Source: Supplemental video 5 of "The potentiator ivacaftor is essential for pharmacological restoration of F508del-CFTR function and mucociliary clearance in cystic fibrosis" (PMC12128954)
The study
The authors grow nasal epithelial cells from cystic fibrosis patients homozygous for F508del-CFTR at air-liquid interface and compare the CFTR correctors elexacaftor plus tezacaftor (ET), the same pair plus the potentiator ivacaftor (ETI), and vehicle, for their effects on chloride secretion, mucus properties and mucociliary transport.

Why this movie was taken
It is one of a set (Videos 4-6) recording mucociliary transport under the different treatments; the frames are labelled ET. Cultures were washed, 2 µm Nile red fluorescent polystyrene beads were put on the apical surface, and drug was given, normally for 3 days before imaging without further washing so that mucus could accumulate. Single panel, wide-field fluorescence, 2.5x air objective, one image per second for 1 min (60 frames; 'T = 1 min' is printed on both the first and last frames, so it appears to give the total duration). Beads were tracked with FIJI TrackMate; the magenta circles are presumably detected beads and the blue lines their tracks (colours not explained in the text). Scale bar 500 µm.

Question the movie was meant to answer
Do beads on the surface of an ET-treated culture move, and if so how fast, in what direction and where?

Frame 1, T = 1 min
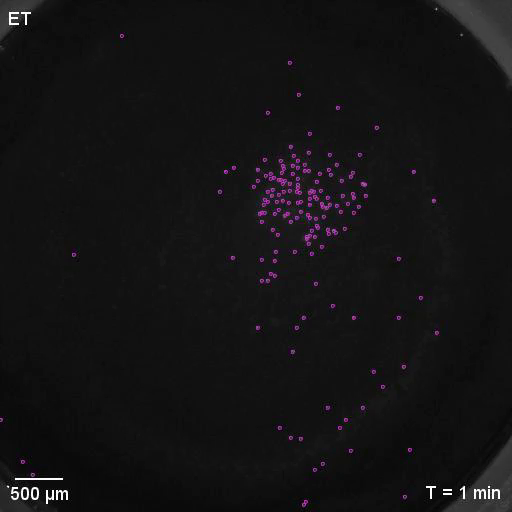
The culture is a human nasal epithelium grown at air-liquid interface, normally a mix of ciliated, mucus-secreting and basal cells. Ciliated cells beat in a thin periciliary liquid and push the overlying mucus, whose hydration depends on chloride and bicarbonate leaving through CFTR, with water following. F508del-CFTR misfolds and is mostly degraded before reaching the apical membrane, so CF mucus becomes concentrated, sticky and hard to move. Elexacaftor and tezacaftor help the protein fold and reach the surface; without added ivacaftor, its channel gating gets less help, although other work suggests elexacaftor also potentiates somewhat. The 2 µm beads, each circled by the tracker, report movement of the surface layer; cells, cilia and mucus are not resolved here.

The surface layer already holds its beads unevenly: well over a hundred crowd into an off-centre patch roughly 1.2 mm across, while the others lie sparsely around it and toward the culture's edge. A mucus clump may be holding them, ciliary currents may have swept them into the middle of a swirl, as happens in other airway cultures, or they may remain where they were deposited. No tracks have been drawn yet, so this frame cannot tell whether the cilia are moving the layer; displacement over the next minute will.

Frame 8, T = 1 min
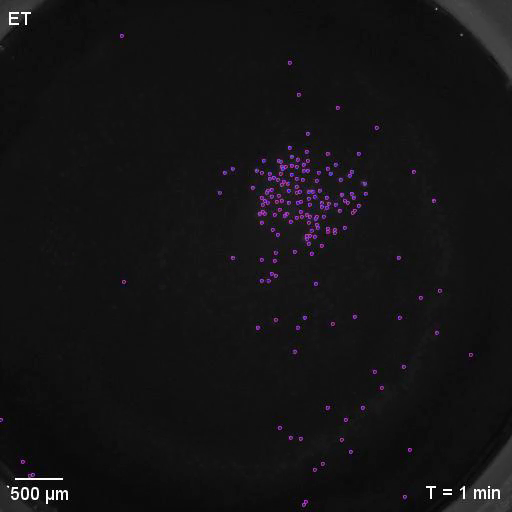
The surface layer is already moving, presumably driven by cilia, but slowly and only over part of the epithelium, as a weak counterclockwise swirl. Beads along the patch's upper side drift one way, those beyond its lower side drift the opposite way, and its two flanks move in opposite directions. Stage drift could not do this. The fastest beads shift only about 15-25 µm over roughly seven seconds, or 2-3 µm/s, leaving very short tracks.

Most beads nearer the culture's edge stay put, so either mucus there is stuck to the cells or local beating is weak or poorly aligned; these frames cannot separate the two. Ordered motion within the swirl suggests many ciliated cells whose beat directions are arranged around a circle, as mapped beneath mucus swirls in bronchial cultures (PMC5799192), probably coupled through cohesive mucus. The swirl may have gathered the beads, but its slowest zone lies near the patch's lower margin rather than its middle, so adhesion or initial placement could equally explain the crowding. Isolated detections that appear or vanish elsewhere are probably tracking noise, not transport.

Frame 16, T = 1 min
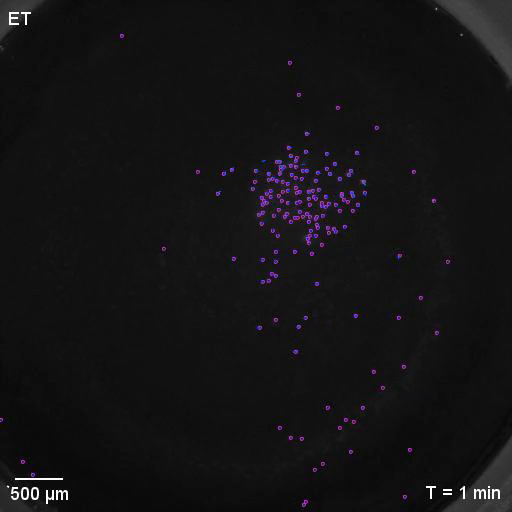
The same slow counterclockwise swirl continues, with no clear speeding up or spreading. The fastest beads travel about 15-25 µm over roughly eight seconds, or 2-3 µm/s. Their direction persists from the last interval, so this is sustained transport, as cilia would give, rather than mucus rocking back and forth on an elastic tether.

The circulation reaches beyond the crowded patch: beads more than a millimetre below its centre creep about 15 µm in the opposite direction to those along its top, while the zone between barely moves. One detection among those lower drifters stays fixed while its neighbours pass. It marks a dim feature, perhaps a bead or debris resting on the cells beneath the moving layer. Many beads toward the upper and outer edge are still stationary, so coordinated pushing fails to move the whole layer.

The patch does not visibly tighten, so there is no sign here that the swirl is gathering beads; they may simply have been deposited there. ET's effect cannot be judged without vehicle and ETI cultures.

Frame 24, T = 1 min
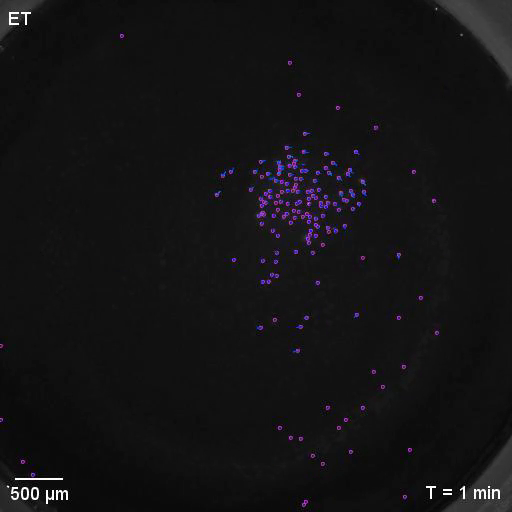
The swirl holds its counterclockwise direction, so its drive, presumably ciliary, is steady on this timescale. The fastest beads advance about 15-25 µm in roughly eight seconds, or 2-3 µm/s, the same as before.

The longer tracks show how the surface layer turns. Beads along the patch's upper edge and those over a millimetre below move fastest, in opposite directions, while beads near its lower margin scarcely move. Speed rising with distance from a quiet centre, with neighbours largely keeping their arrangement, fits mucus turning as a cohesive sheet rather than as a thin, freely shearing liquid, though viscosity is not measured here. At this pace one turn would take tens of minutes.

Above the patch, transport fails abruptly: beads only about 0.4 mm beyond the moving ones stay fixed. Mucus there is probably anchored or interrupted, or those beads sit on the cells over poorly beating cilia.

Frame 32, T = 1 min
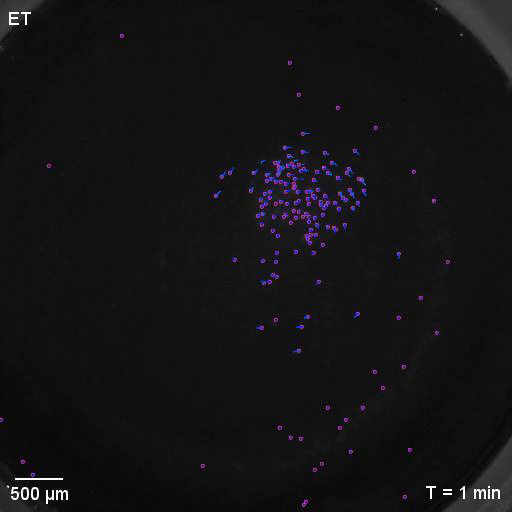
The surface layer sustains the same counterclockwise circulation at an unchanged pace: beads along the patch's upper rim advance roughly 15-20 µm in about eight seconds, so tracks lengthen without bending back or speeding up. Beads far below the patch manage about 10-17 µm the opposite way. If that difference is real, the epithelium is probably pushing harder on the upper side, or the mucus is deforming slightly, and the sheet is not turning perfectly rigidly.

The fixed detection among the lower drifters still has not joined them: it stays within a few micrometres of its earlier place while neighbouring beads have moved roughly 60-80 µm since the start. It therefore marks something outside the moving layer, probably on the cells beneath, rather than a drifting bead.

Transport also stops on the flank facing the culture's edge: one bead stays put roughly 0.4 mm outward from a drifting neighbour. Together with the still beads above the patch, this suggests that the moving mucus is bordered by anchored mucus or poorly driven epithelium, which the movie cannot tell apart.

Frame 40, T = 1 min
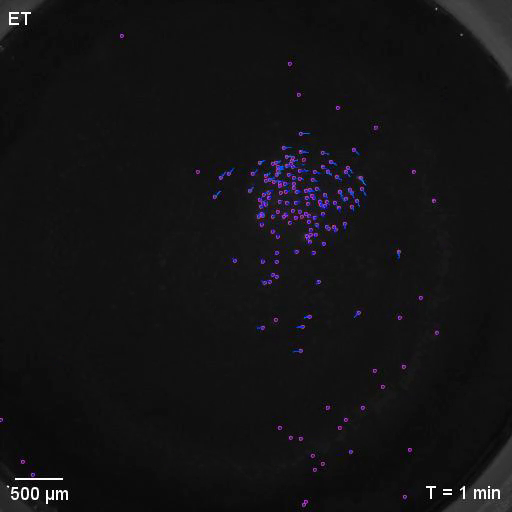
The mucus keeps turning in the same direction at the same steady rate, close to rigidly. Over about eight seconds, beads roughly 1 mm from the quiet centre move similar distances: about 15-20 µm above the patch, 10-17 µm below it, and somewhat over 10 µm for the lone drifter on the flank toward the culture's edge. The upper side stays slightly ahead, as in the last interval, so a modest imbalance in pushing or drag remains likely, although single-interval values carry several micrometres of scatter. Cohesive mucus could average the forces of many ciliated cells this way, giving one turn in roughly 50 minutes.

The fixed detection among the lower drifters stays in place while its neighbours pass, which again places it outside the moving mucus.

The beads above the patch still do not move appreciably, so the swirl is not recruiting the surrounding layer.

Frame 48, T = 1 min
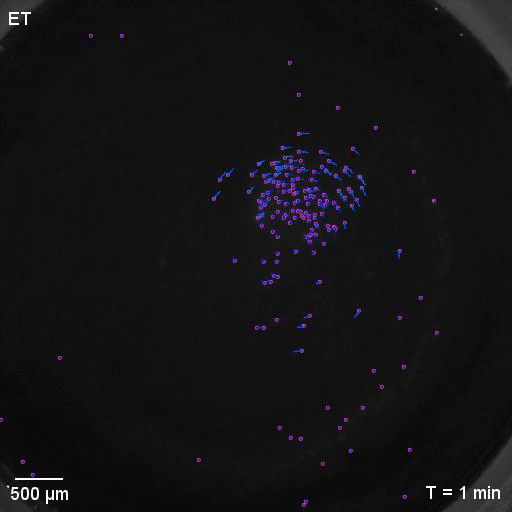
The mucus keeps turning counterclockwise without visible acceleration or fatigue of its drive. The accumulated tracks average out interval-to-interval scatter: since the start, beads above the patch have covered about 100-115 µm, those farthest below about 80-100 µm, and the lone outer-flank drifter about 80-90 µm. At similar distances from the quiet centre, the upper side is therefore turning somewhat faster. Ciliary drive may be stronger or better aligned there, or drag from anchored mucus greater elsewhere, with cohesive mucus evening out only part of the difference.

The fixed detection among the lower drifters has shifted less than 10 µm since it was first picked up, within the scatter of a flickering dim feature and far short of its neighbours' travel. It is probably not a bead carried by the mucus.

Beads above the swirl still show no sustained movement. The transport boundary therefore persists, consistent with local anchoring or weak drive rather than a swirl slowly recruiting the surrounding mucus.

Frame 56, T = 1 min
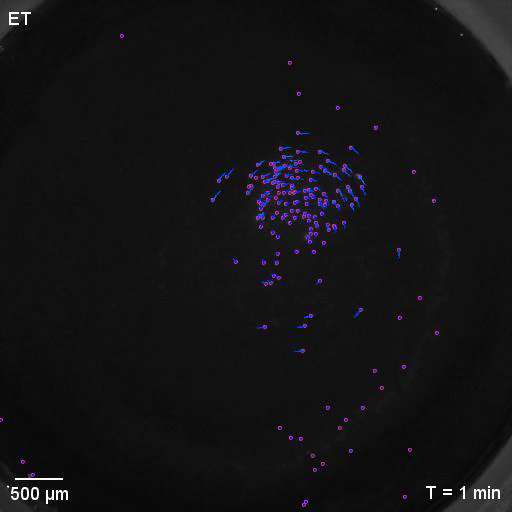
The same circulation continues for another eight seconds or so, the fastest beads advancing about 15-20 µm, or roughly 2 µm/s. The longest tracks, near 120-130 µm, average to a similar speed over the recording so far, so drive has been nearly constant.

The tracks now sample most of the loop. Beads on the flank away from the culture's nearer edge bend round toward the lower drifters, and those drifters lead toward the beads rising on the outer flank. The mucus is therefore apparently recirculated rather than cleared. In bronchial cultures such swirls overlie ciliated cells whose beat directions are ordered in a circle and do not depend on the shape of the chamber (PMC5799192); that ordering is the likely cause here, although beating is not seen.

Beads beyond the swirl shift no more than the measurement scatter. In healthy bronchial cultures mucus can move at about 24 µm/s (PMC3553101), roughly ten times faster, but concentrated mucus and weak or misaligned beating could both cause this slowness.

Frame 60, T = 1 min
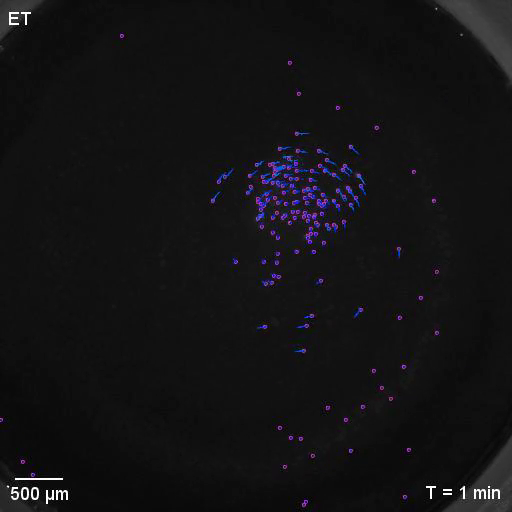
The mucus keeps turning counterclockwise until the recording ends. Over roughly four seconds, beads at the upper rim and below the patch advance only about 3-20 µm in opposite directions, too short a step to show any change from about 2 µm/s.

Across the minute, upper-rim beads about 1 mm from the quiet centre have gone 120-140 µm, while those far below and on the outer flank have gone about 90-125 µm, so cohesive mucus shares the driving force unevenly, though not grossly so. Most of the sheet has turned 5-8 degrees, making one turn take about 50 minutes overall. No bead completes a loop, so recirculation is inferred from the track directions.

Persistent beads above the swirl and toward the culture's nearer edge remain still, whereas isolated flickering detections are no evidence of anchored mucus. In this ET-treated culture some cilia presumably cooperate, giving slow, local, rotating transport. Whether correction without added ivacaftor improved hydration or mucus properties requires the vehicle and ETI cultures.

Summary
The surface layer of this ET-treated culture turns as a slow, local, counterclockwise swirl, presumably driven by ciliated cells. In the opening frame the beads already crowd into an off-centre patch. Within about 7 s, opposite sides of the swirl have moved in opposite directions, and the rotation then continues at a near-constant pace to the end (about 59 s).

Across the minute, beads at the upper rim travel about 120-140 µm, a little over 2 µm/s, and most distant drifters on the opposite side about 90-125 µm. Speed rises with distance from a quiet centre, suggesting that cohesive mucus couples many cells' beating. Most of the swirl turned about 5-8 degrees, so one turn would take about 50 minutes.

Many beads outside the swirl stayed still. One fixed detection among the lower drifters marks a dim feature that the moving layer passes, probably on the cells. Cilia, hydration and CFTR activity were not seen directly.

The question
Yes, beads move, but only in part of the culture. They circle counterclockwise within a swirl about 2-2.5 mm across, from near zero at its centre to about 2 µm/s at its rim. Beads beyond it, toward the culture's nearer edge and on both adjoining sides, are largely stationary.

The movie answers movement, direction and location clearly. The curved tracks from about frame 24 onward show the circulation, and comparing first with last gives displacement. Speed is approximate because the printed clock does not advance and I assume one frame per second.

The companion movies give context. The vehicle culture (Video 4) also turns slowly, clockwise, at about 3-4 µm/s for its fastest beads, with many beads still. The ETI culture (Video 6) turns counterclockwise at about 25 µm/s near its rim. In these examples ET does not outpace vehicle, while ETI is about ten times faster than ET. With one culture each, this shows a contrast but not a treatment effect; replicates are needed.

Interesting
1. The rim moves fastest, yet still beads lie only 0.3-0.4 mm outside it. The swirl may be a mucus raft with a torn or slipping border, or the still beads may sit on cells with poorly driven cilia. The boundary is clear; its cause is uncertain. Label mucins, image bead depth and map beating on both sides.

2. The swirl is not fully rigid. Some beads on the lower part of the flank away from the culture's nearer edge turned only about 5 degrees, against 7-8 degrees at the upper rim. Mucus there may be softer, more strongly dragged or less well driven. I am moderately confident of the lag. Fit a rotation field over longer recordings and combine it with mucus rheology and beat-direction maps.

3. A faint diffuse bright spot lies about 0.15 mm from the rotation centre and stays there. It could be a mucus plug pinning the swirl, or merely clumped beads at a pivot set by cilia alignment. A similar glow sits at the patch's margin about 0.4 mm from the centre, which favours the second reading. Confidence is low. Wash the surface, add fresh beads and see whether the centre returns to the same place.

